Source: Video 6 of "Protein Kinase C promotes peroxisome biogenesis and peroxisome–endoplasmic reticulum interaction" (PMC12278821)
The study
The authors screen kinase inhibitors for effects on peroxisome abundance in cultured human cells, then ask what protein kinase C (PKC) does to peroxisomes and to their relationship with the endoplasmic reticulum (ER).

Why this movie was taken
It is one of three movies (Videos 4 to 6) of live human U2OS cells treated with the PKC inhibitor Go6983 (1 µM, 24 h), made to be compared with three control movies (Videos 1 to 3). Red is ER-mCherry, an overexpressed ER marker; green is GFP-SKL, an overexpressed GFP carrying a peroxisomal targeting signal, marking peroxisomes. Single panel, both colours merged, live confocal time-lapse. Frames were collected one per 2 s and are displayed at three per second; no clock is printed. The file has 115 frames, of which about 95 are distinct, so some are repeats and the exact duration is uncertain. Scale bar 5 µm.

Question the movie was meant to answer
In cells treated with the PKC inhibitor, where do peroxisomes lie relative to the ER, and how do they move over time?

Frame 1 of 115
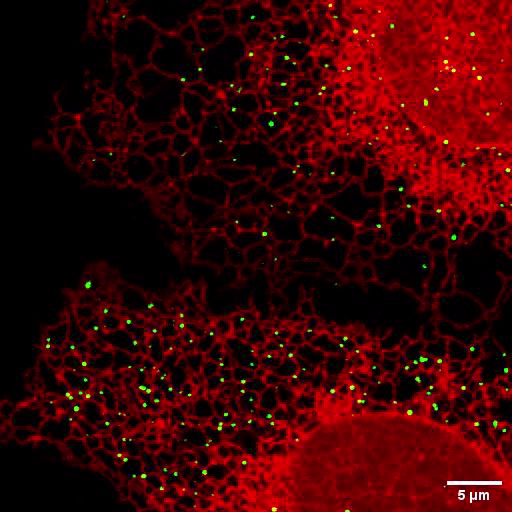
Parts of two U2OS cells lie side by side, each with a continuous ER. The ER forms the envelope that rims the lower cell's nucleus, packs densely around both nuclei, and thins outward into tubules joined at three-way junctions. Peroxisomes, which oxidise fatty acids and handle hydrogen peroxide, are the separate GFP-SKL puncta; they import this protein from the cytosol through the receptor PEX5.

From other work, the peroxisomal protein ACBD5 binds ER VAP proteins, holding the membranes nanometres apart so lipids can pass between them. These tethers also restrain peroxisomes, which otherwise jiggle in the cytoplasm or occasionally run along microtubules; losing ACBD5 raises their mean speed (PMC5294785). Phosphorylation of ACBD5 can strengthen or block the tether (PMC8759595), so after 24 h of Go6983 the question is whether peroxisomes stay with the ER and how freely they move.

At this moment both cells hold many small, scattered peroxisomes, with a few close pairs or clusters in the lower cell. Many overlap or abut ER tubules, but several in the upper cell's open periphery sit within mesh gaps, apart from any in-focus tubule. That sparse region is the most informative: in dense perinuclear ER, overlap could arise by chance, even gap peroxisomes carry some signal in the ER channel so mixed signal alone is no sign of contact, and light microscopy cannot resolve a tether. Attachment, mobility and any drug effect need the later frames and the controls.

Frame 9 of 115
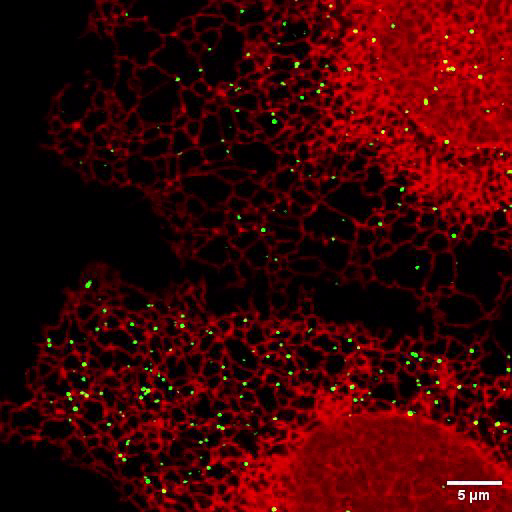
The ER network remodels while most peroxisomes make only short local shifts. The change comes as one step between near-identical, probably repeated frames, so it likely spans a single sampling interval, nominally 2 s, and cannot give sustained speed or direction.

In the upper cell's thin periphery, tubules shift and their meshes change shape, probably through sliding junctions and tubule growth or retraction along microtubules. Peroxisomes over its dense perinuclear ER hardly move, whereas a peroxisome in a wide peripheral mesh gap is displaced by roughly half a micrometre yet remains away from any in-focus tubule. That makes loose or absent ER attachment plausible for this organelle, although a tether to a tubule above or below the focal plane could escape detection.

In the lower cell, a small peroxisome cluster near the nucleus shifts but stays together. Nothing here clearly shows a long microtubule-driven run; cytoplasmic jostling or ER movement could account for these steps.

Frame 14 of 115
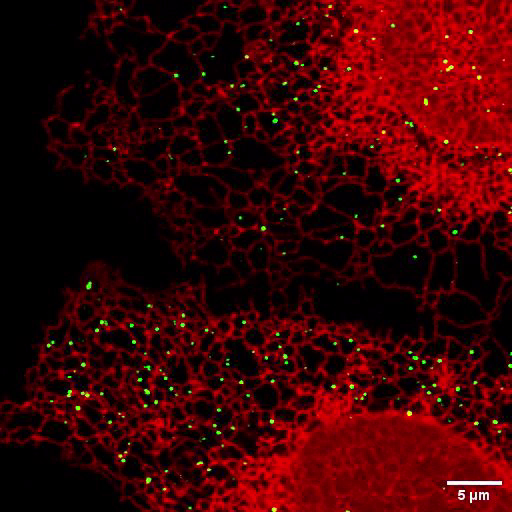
Peroxisomes in the lower cell can move independently of one another: the compact cluster midway between its nucleus and its left edge opens into a looser row spread over 2-3 µm. The group near the nucleus spaces out more modestly, so its members are probably near neighbours rather than bound together. ER sliding, cytoplasmic jostling or short motor-driven steps could each separate them.

In the upper cell's periphery, the peroxisome isolated in a wide mesh gap shifts about 1 µm yet stays inside that gap, again touching no in-focus tubule, which strengthens the case for loose or absent attachment. Meanwhile the tubules around it rearrange their junctions. Peroxisomes over the dense perinuclear ER mostly keep their places, as does the bright one at the lower cell's edge.

All of this appears as one jump followed by near-identical, probably repeated frames, so neither paths nor speeds are resolved, and a drug effect still requires the controls.

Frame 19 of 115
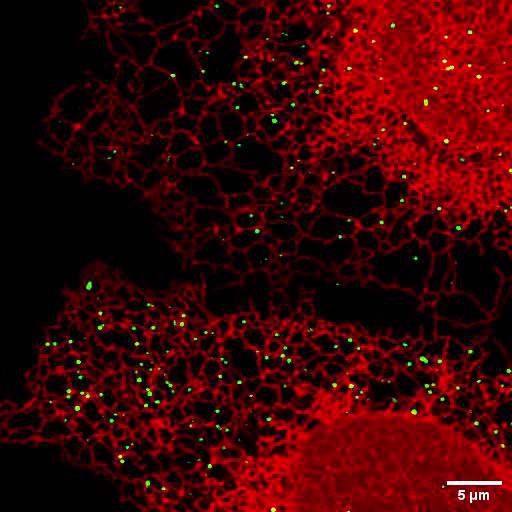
Peroxisomes in these inhibitor-treated cells differ in mobility even among neighbours. The one isolated in the upper cell's wide mesh gap barely moves this time, after larger earlier displacements, and still touches no in-focus tubule. Distance from visible ER therefore does not guarantee constant motion; the cytoskeleton, or ER outside the focal plane, could restrain it.

Nearby, two peroxisomes stay against ER as the mesh changes shape: one keeps its place beside a tubule, while another shifts over half a micrometre but remains next to a junction. That fits tethering, though chance proximity is also possible. Others in the same periphery shift by up to about 1 µm.

Above the lower cell's nucleus, loosely spaced peroxisomes rearrange, and some now form a touching or overlapping pair. This is probably a close approach, since mature mammalian peroxisomes are not known to fuse readily. Again, one step precedes unchanged frames, so the stillness within that run is probably repetition rather than pausing.

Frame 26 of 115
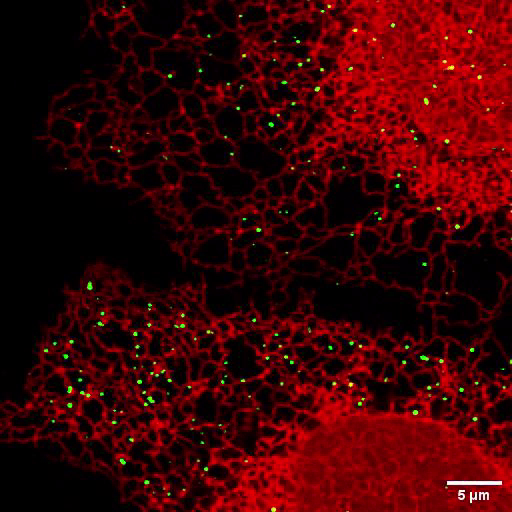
The peroxisome that had been isolated in the upper cell's wide mesh gap reaches the gap's margin, so its separation from visible ER was temporary. It moves about 1 µm toward the bordering tubule, then nearly as far along that side, staying close to the ER. The change of direction fits loose jostling or weak contact better than a steady motor run; proximity alone does not show a tether formed.

In the same periphery, a second peroxisome appears beside one near a junction. It may have run about 2 µm along a microtubule or entered the focal plane. The ER rebuilds its mesh meanwhile, and a straight tubule now crosses a formerly open area.

Above the lower cell's nucleus, two peroxisomes come together and separate again, supporting brief contact rather than fusion, while a nearby doublet stays together. Perinuclear peroxisomes in the upper cell mostly hold position.

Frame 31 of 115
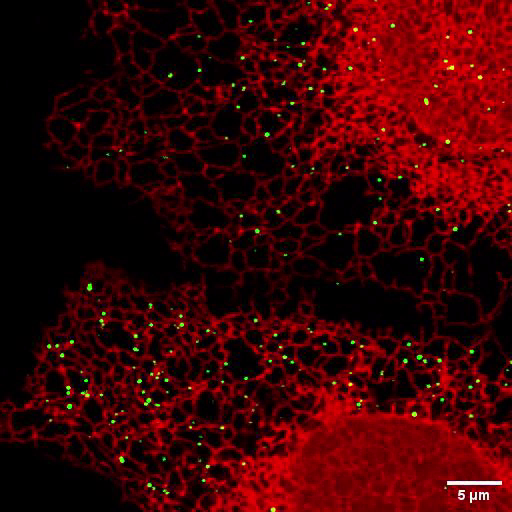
Peroxisomes in the upper cell's periphery change places relative to one another, while many others barely move, so the mixed mobility persists. Beside a large ER-free gap near the dense ER, a close pair is no longer present: peroxisomes now sit about 2 µm apart along the margin. The pair probably separated, although exchange with neighbours or movement through focus could give the same result. Another peroxisome just above appears to shift nearly 2 µm, the best candidate here for a short microtubule run, but one step cannot establish its path.

ER and peroxisome may also move together: a peroxisome on the tubule dividing two meshes shifts about 1 µm and still appears to lie on the divider as the meshes change shape. That fits attachment better than static overlap does, though shared cytoplasmic flow could carry both.

Peroxisomes over the upper cell's perinuclear ER and the bright one at the lower cell's edge largely hold position. Once more, all change comes in one step after repeated frames.

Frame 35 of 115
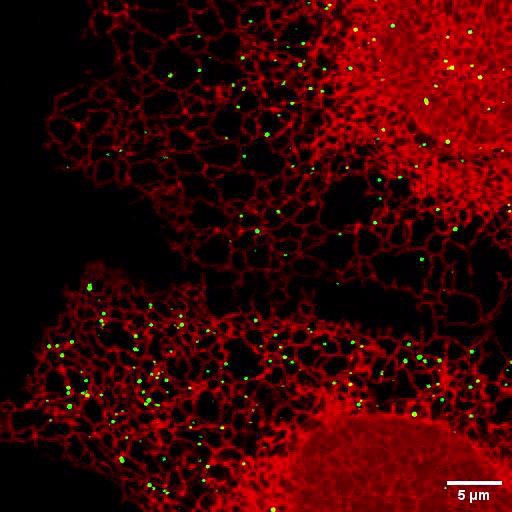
Neither the peroxisomes nor the ER visibly change over this interval, and the stillness is probably repeated frames rather than a pause in the cells. Even the thin peripheral tubules of the upper cell, which shifted at each earlier step, keep every junction and mesh shape. Living ER would be unlikely to freeze together with every loosely held peroxisome, so this says nothing about tethering or an effect of Go6983.

The held moment does show how varied peroxisome positions are. In the lower cell, a bright peroxisome lies against the ER next to the nuclear envelope, and several others line the edges of nearby mesh gaps. In the upper cell's periphery, one sits inside a wide gap, roughly half a micrometre from the bordering tubule. Such a separation is too wide for a nanometre-scale tether to that tubule, although ER outside the focal plane could still hold it.

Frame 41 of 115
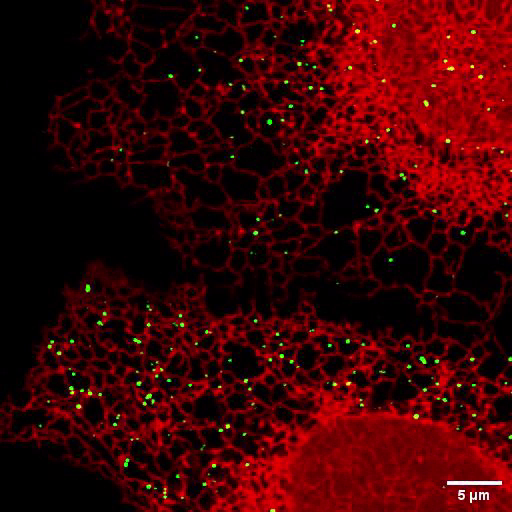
A peroxisome in the upper cell's wide periphery now makes the clearest directed movement so far, without visible ER contact. The one about half a micrometre from a tubule moves nearly 2 µm across its mesh gap, then about 1 µm farther the same way, ending roughly 1 µm from the nearest in-focus tubule. Its steps, probably one sampling interval each (nominally 2 s), fit a short microtubule-motor run. Drift or cytoplasmic jostling remains possible, as does ER outside the focal plane.

Meanwhile another peroxisome in this periphery shifts back and forth by up to about 1 µm yet stays beside the same tubule, as a tethered or confined one might. The ER rearranges nearby parallel tubules into new polygonal meshes.

Above the lower cell's nucleus, two peroxisomes come into contact, and the doublet then turns while staying together. That suggests more than chance overlap, but not fusion. The peroxisome beside the nuclear envelope barely moves.

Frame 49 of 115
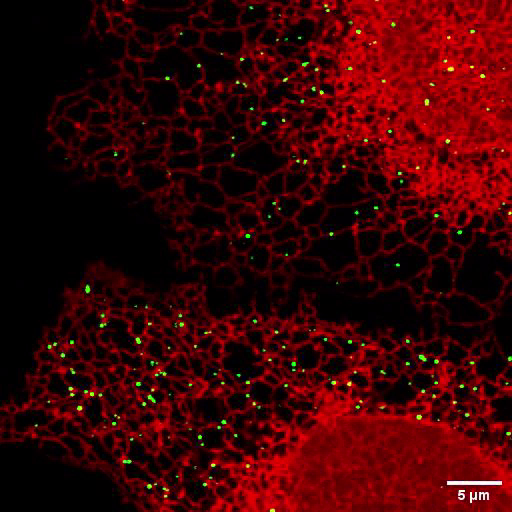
The ER extends into open cytoplasm while peroxisomes at the edge of that space rearrange. In the upper cell, a tubule now crosses the large ER-free gap beside the dense ER, and nearby meshes change shape; the tubule may have grown or slid in along a microtubule, or come into focus. Of two peroxisomes at the gap's margin, one stays put while its neighbour moves about 1 µm away and ends just beside the new tubule. Contact with the ER can therefore arise because the ER moves too, though proximity alone does not show tethering.

The peroxisome that made the apparent directed run shifts only about 0.7 µm, still without visible ER contact, so that run did not continue at the same pace. Another pair by the dense ER loosens, while a doublet in the lower cell turns but stays together. Two peroxisomes bordering a separate gap, and most perinuclear ones, hold position.

All of this again comes in one step.

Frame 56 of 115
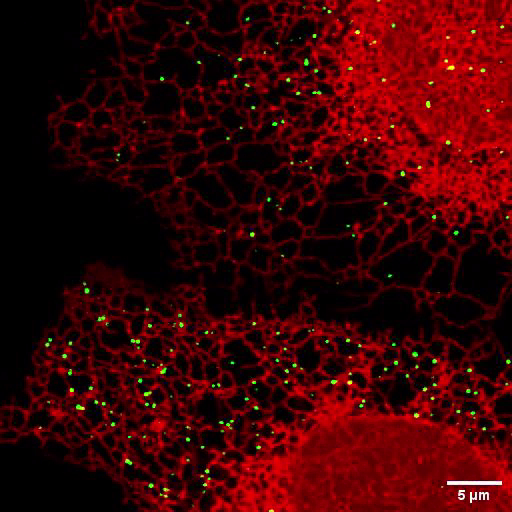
A peroxisome in the upper cell's periphery now appears to travel along the ER. In one step, a peroxisome lying on a tubule is replaced by one about 2 µm farther along, beside a junction. In the next step it remains there while surrounding meshes change shape. A microtubule run alongside the tubule, followed by capture or confinement, is plausible, although neighbouring peroxisomes could have exchanged places.

The two peroxisomes at the large gap's margin separate from nearly 2 to about 4 µm, and one stays close to the tubule that recently entered the gap. The peroxisome without visible ER contact moves only 0.6-0.8 µm per step and remains inside its mesh, more like jostling than a sustained run.

At the lower cell's edge, the elongated bright peroxisome signal resolves into two spots, from either abutting neighbours separating or fission. The doublet above the nucleus now looks single, through overlap or departure of one member. Perinuclear peroxisomes still barely move.

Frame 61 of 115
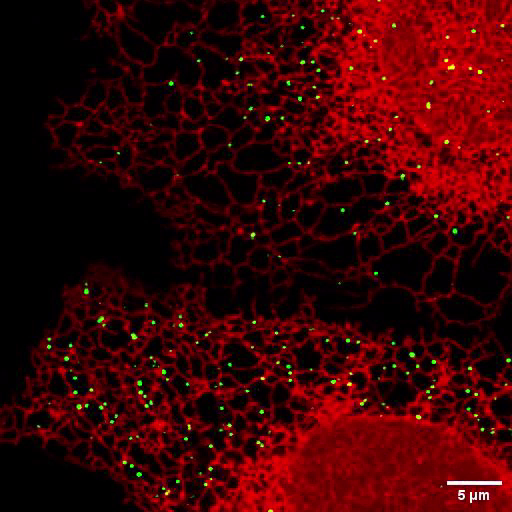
Peroxisomes that sit close together in the upper cell's periphery part company, one keeping its place on the ER while the other leaves, so attachment seems to be decided organelle by organelle. Of a close pair beside a junction, one stays next to the ER and its partner moves about 1.5 µm into the neighbouring mesh gap, ending roughly half a micrometre from the nearest in-focus tubule. Loss of a tether, a short motor-driven step or jostling of a peroxisome never attached would all look like this.

Nearer the dense ER, a bright elongated peroxisome signal becomes two spots about 1 µm apart. Two spots about that far apart were already present there one image before the elongated one, so two neighbours touching and separating again is likelier than fission, which in mammalian cells uses DRP1.

The ER reshapes its peripheral meshes, yet a bright peroxisome beside one of its tubules hardly moves, as do most perinuclear ones. The new positions come in a single step, nominally 2 s, so the paths remain unresolved.

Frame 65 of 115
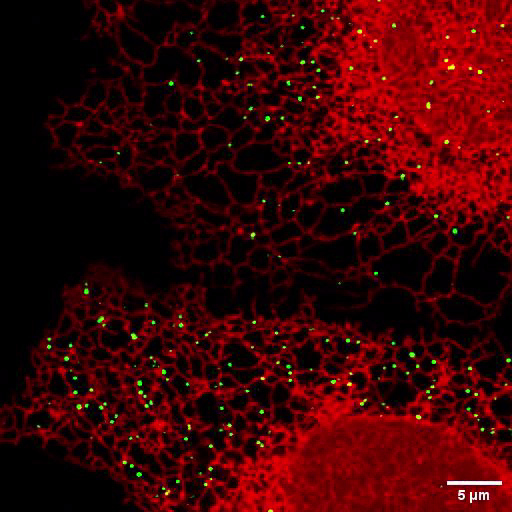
Neither the peroxisomes nor the ER visibly change over this interval. Even the thin tubules of the upper cell's periphery keep their junctions, and the peroxisome recently seen apart from its neighbour stays about half a micrometre from the nearest in-focus tubule. As in the earlier held interval, this is probably one image repeated, because loosely held organelles and a living ER network would hardly stop together. It therefore does not show that peroxisomes have paused, become tethered or responded to Go6983.

The held positions still show both arrangements in the same periphery: one peroxisome sits beside the end of a tubule, while another lies inside a mesh gap. Contact with in-focus ER is thus not universal here, though whether the inhibitor changes how common it is needs the control cells.

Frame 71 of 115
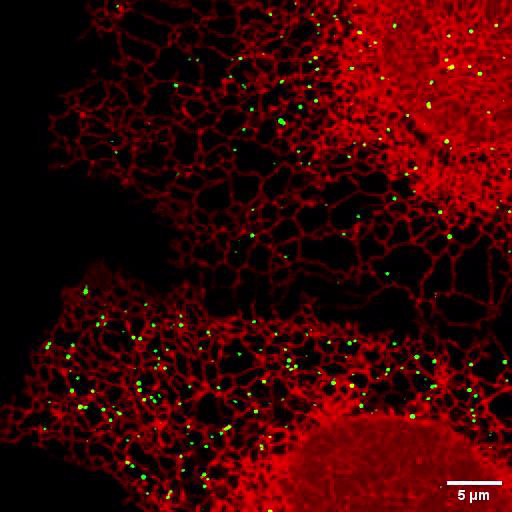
Peroxisomes in the upper cell's periphery make larger steps that change direction, which fits loose confinement and jostling better than a sustained motor run. Assuming the same organelle is followed, one well inside a mesh gap moves about 1.4 µm, then roughly 2 µm on a different heading, without leaving the gap. Another, at the edge of a wide gap, moves about 1 µm along the edge and then about 1.5 µm back across it. By contrast, a peroxisome on a nearby tubule shifts less than 1 µm per step and stays on that tubule while the ER redraws its meshes, as a tethered one might.

Closer to the dense ER, two peroxisomes over 1 µm apart converge over both steps into one compact signal, probably touching rather than fusing. The pair at the lower cell's edge also merges again into one spot, so abutting neighbours now seem likelier there than the fission I suggested earlier. Perinuclear peroxisomes barely move.

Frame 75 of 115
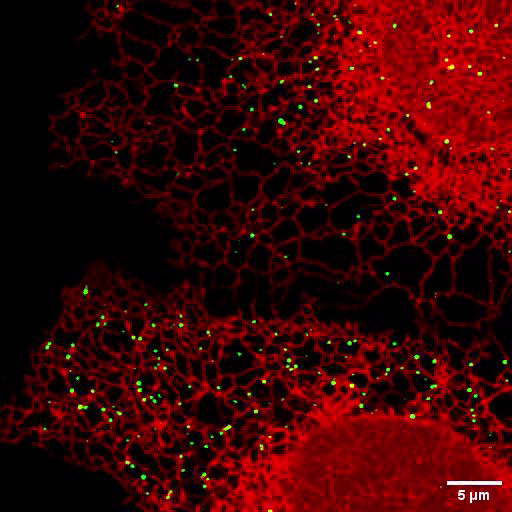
Neither the peroxisomes nor the ER visibly change over this interval. Even the freely shifting peroxisomes in the upper cell's mesh gaps and the thin tubules around them keep their places, so this is probably another repeated image and says nothing about tethering, pausing or Go6983.

The held positions do show that separation from in-focus ER is not confined to the upper cell's sparse periphery. In the lower cell, one peroxisome sits inside a mesh gap, apparently more than half a micrometre from the bordering tubules, while many others lie on or beside the ER. Nearer that cell's nucleus, an elongated peroxisome signal about 1 µm long overlaps the ER, with smaller peroxisomes in a row beside it. It could be one elongated organelle or abutting neighbours, possibly aligned along a microtubule, and only later movement could distinguish these.

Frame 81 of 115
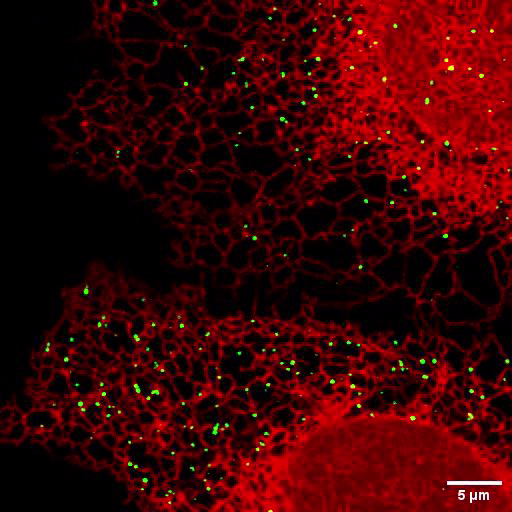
A peroxisome in the upper cell's periphery crosses open cytoplasm and reaches the ER, again showing that separation from visible ER can be temporary. It moves about 1.7 µm from inside a wide mesh gap to the gap's margin, then roughly 1 µm farther in a similar direction, ending beside a neighbouring tubule. Two steps on a similar heading fit a short microtubule-driven run, but jostling is not excluded and arrival does not show that a tether formed. The ER meanwhile moves junctions and redraws the surrounding meshes.

In the lower cell, the elongated signal and its row of smaller neighbours rearrange into a loose group of distinct spots. Abutting peroxisomes now seem likelier than one elongated organelle, although fission remains possible. Farther along, above the nucleus, several peroxisomes gather within about 1.5 µm.

The peroxisome beside the nuclear envelope and most perinuclear ones barely move. Two single-step changes bracket probably repeated frames.

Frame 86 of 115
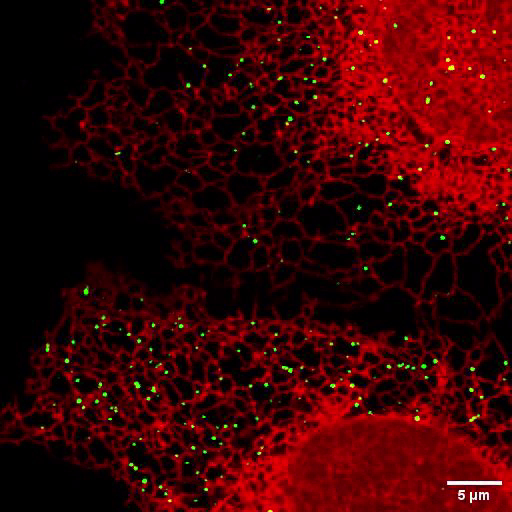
Peroxisomes in the lower cell spread from compact groups into rows. Above its nucleus, a tight cluster and two nearby peroxisomes become a line of about six spots over roughly 4 µm. Farther left, another cluster opens into a row nearly 3 µm long. The rows may follow microtubules, with motors moving members by different amounts, though ER meshes reshape around them and could guide or jostle them too. This again favours neighbours gathering transiently over stable clusters.

In the upper cell's periphery, one peroxisome shifts about 0.9 µm within a wide mesh gap, clear of in-focus ER, while two small ones beside a tubule move closer together. Most perinuclear peroxisomes hardly move. A narrow ER-poor cleft along the edge of that cell's nucleus, present since the start, persists near them, perhaps occupied by another organelle.

All this comes in a single step after probably repeated frames, so individual identities within the rows are uncertain and their paths unresolved.

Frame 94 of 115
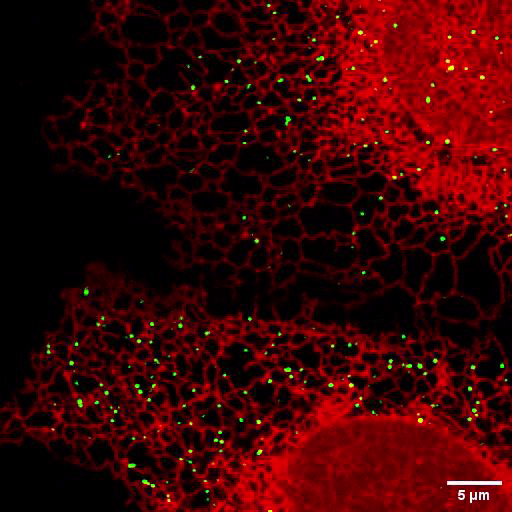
Peroxisomes in the upper cell's periphery again move apart while some keep their ER positions. A close pair beside the tubules bordering a wide mesh gap separates from about 0.6 to 1.2 µm; one ends at the ER margin, the other below it. This fits independently held neighbours, with sliding, jostling or a short motor step all possible. A nearby gap peroxisome shifts only about 0.6 µm as the ER redraws the gap's border, and another, beside a tubule, stays nearly still while its neighbour moves about 0.8 µm.

Toward the dense ER, several separate peroxisomes become compact doublets, probably through close approach. In the lower cell, the row above the nucleus persists with altered spacing, so it outlasts one step, as a shared microtubule or ER boundary might allow; an elongated signal to the right of it resolves into separate spots, probably abutting neighbours.

Most perinuclear peroxisomes barely move. All change comes in one step, so paths stay unresolved.

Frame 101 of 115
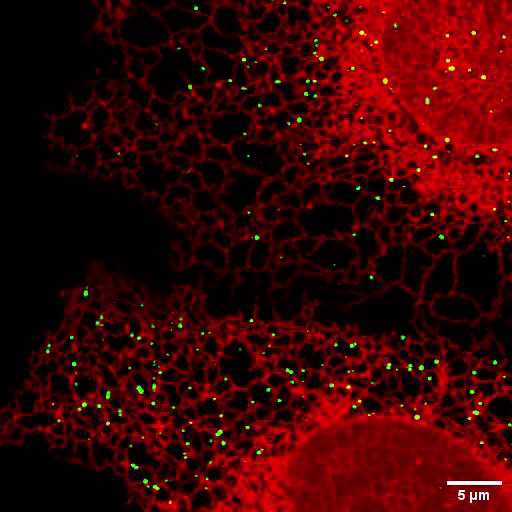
The compact doublets beside the upper cell's dense ER come apart again, supporting transient close approach over fusion. One becomes neighbours about 1 µm apart, and another is replaced by a short row, possibly along a microtubule.

In the sparse periphery, a dim peroxisome beside a tubule appears to move about 1.3 µm into a mesh gap, reaching a short ER spur. It then shifts a similar distance at nearly a right angle, and the spur is no longer visible. That turn fits jostling or a brief, lost contact better than a steady motor run, although so dim an organelle could be misidentified. A neighbour near a tubule takes two half-micrometre steps, while a brighter peroxisome hardly moves as the ER reshapes its mesh.

The lower cell's row above the nucleus persists through both steps with altered spacing, strengthening the case for a shared microtubule or ER boundary. Perinuclear peroxisomes mostly hold position. The two steps bracket probably repeated frames.

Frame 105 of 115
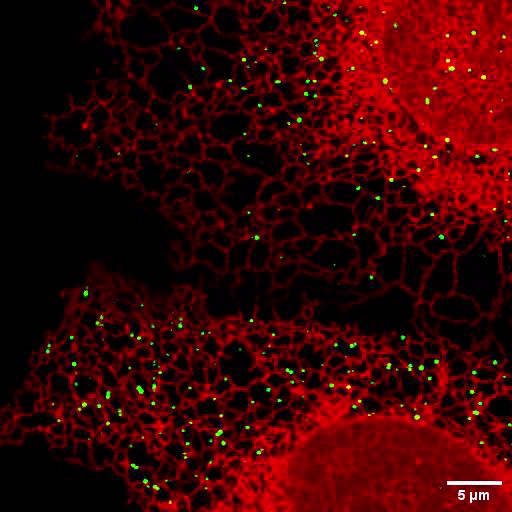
Neither the peroxisomes nor the ER visibly change over this interval. Even the dim peroxisome that recently turned within the upper cell's sparse mesh, and the thin tubules around it, keep their places. As in earlier held stretches, this is probably one image repeated, so it shows neither pausing nor tethering and says nothing about Go6983.

The held positions do suggest why perinuclear overlap is hard to read. Several peroxisomes appear over the upper cell's smoother central region, probably its nucleus, whereas the lower cell's nucleus has almost none. Peroxisomes are cytoplasmic, so those in the upper cell probably lie in a thin layer of ER-rich cytoplasm above or below the nucleus, while the focal plane cuts through the lower nucleus. Their steady positions in earlier steps could reflect crowding in that layer as well as ER attachment.

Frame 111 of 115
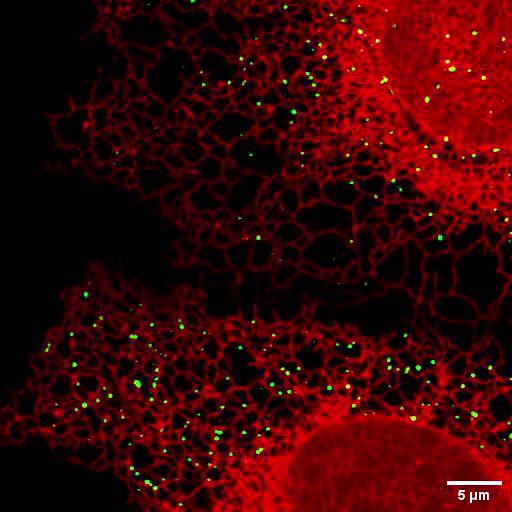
Peroxisomes inside wide ER gaps now step out and return, as loosely confined jostling would predict. In the upper cell, one moves about 1.3 µm across its gap, then about 1.6 µm back. A dimmer one in a lower-cell gap moves about 1 µm toward the margin and then returns. Their reversals argue against steady motor runs and stable ER capture, though a long, flexible link or short opposing motor steps remain possible.

Elsewhere in the lower cell, an elongated peroxisome signal resolves into two spots that move farther apart, while a nearby pair touches and then loosens. Transient neighbours fit both better than fission or fusion, but a brighter doublet stays together throughout. The row above the nucleus also persists.

The upper cell's ER redraws its peripheral meshes, while the cleft along its nucleus's edge persists and varies in shape, with no clear overall widening. Most perinuclear peroxisomes still barely move. The two steps are separated by probably repeated frames; relating this mixed mobility to Go6983 requires the controls.

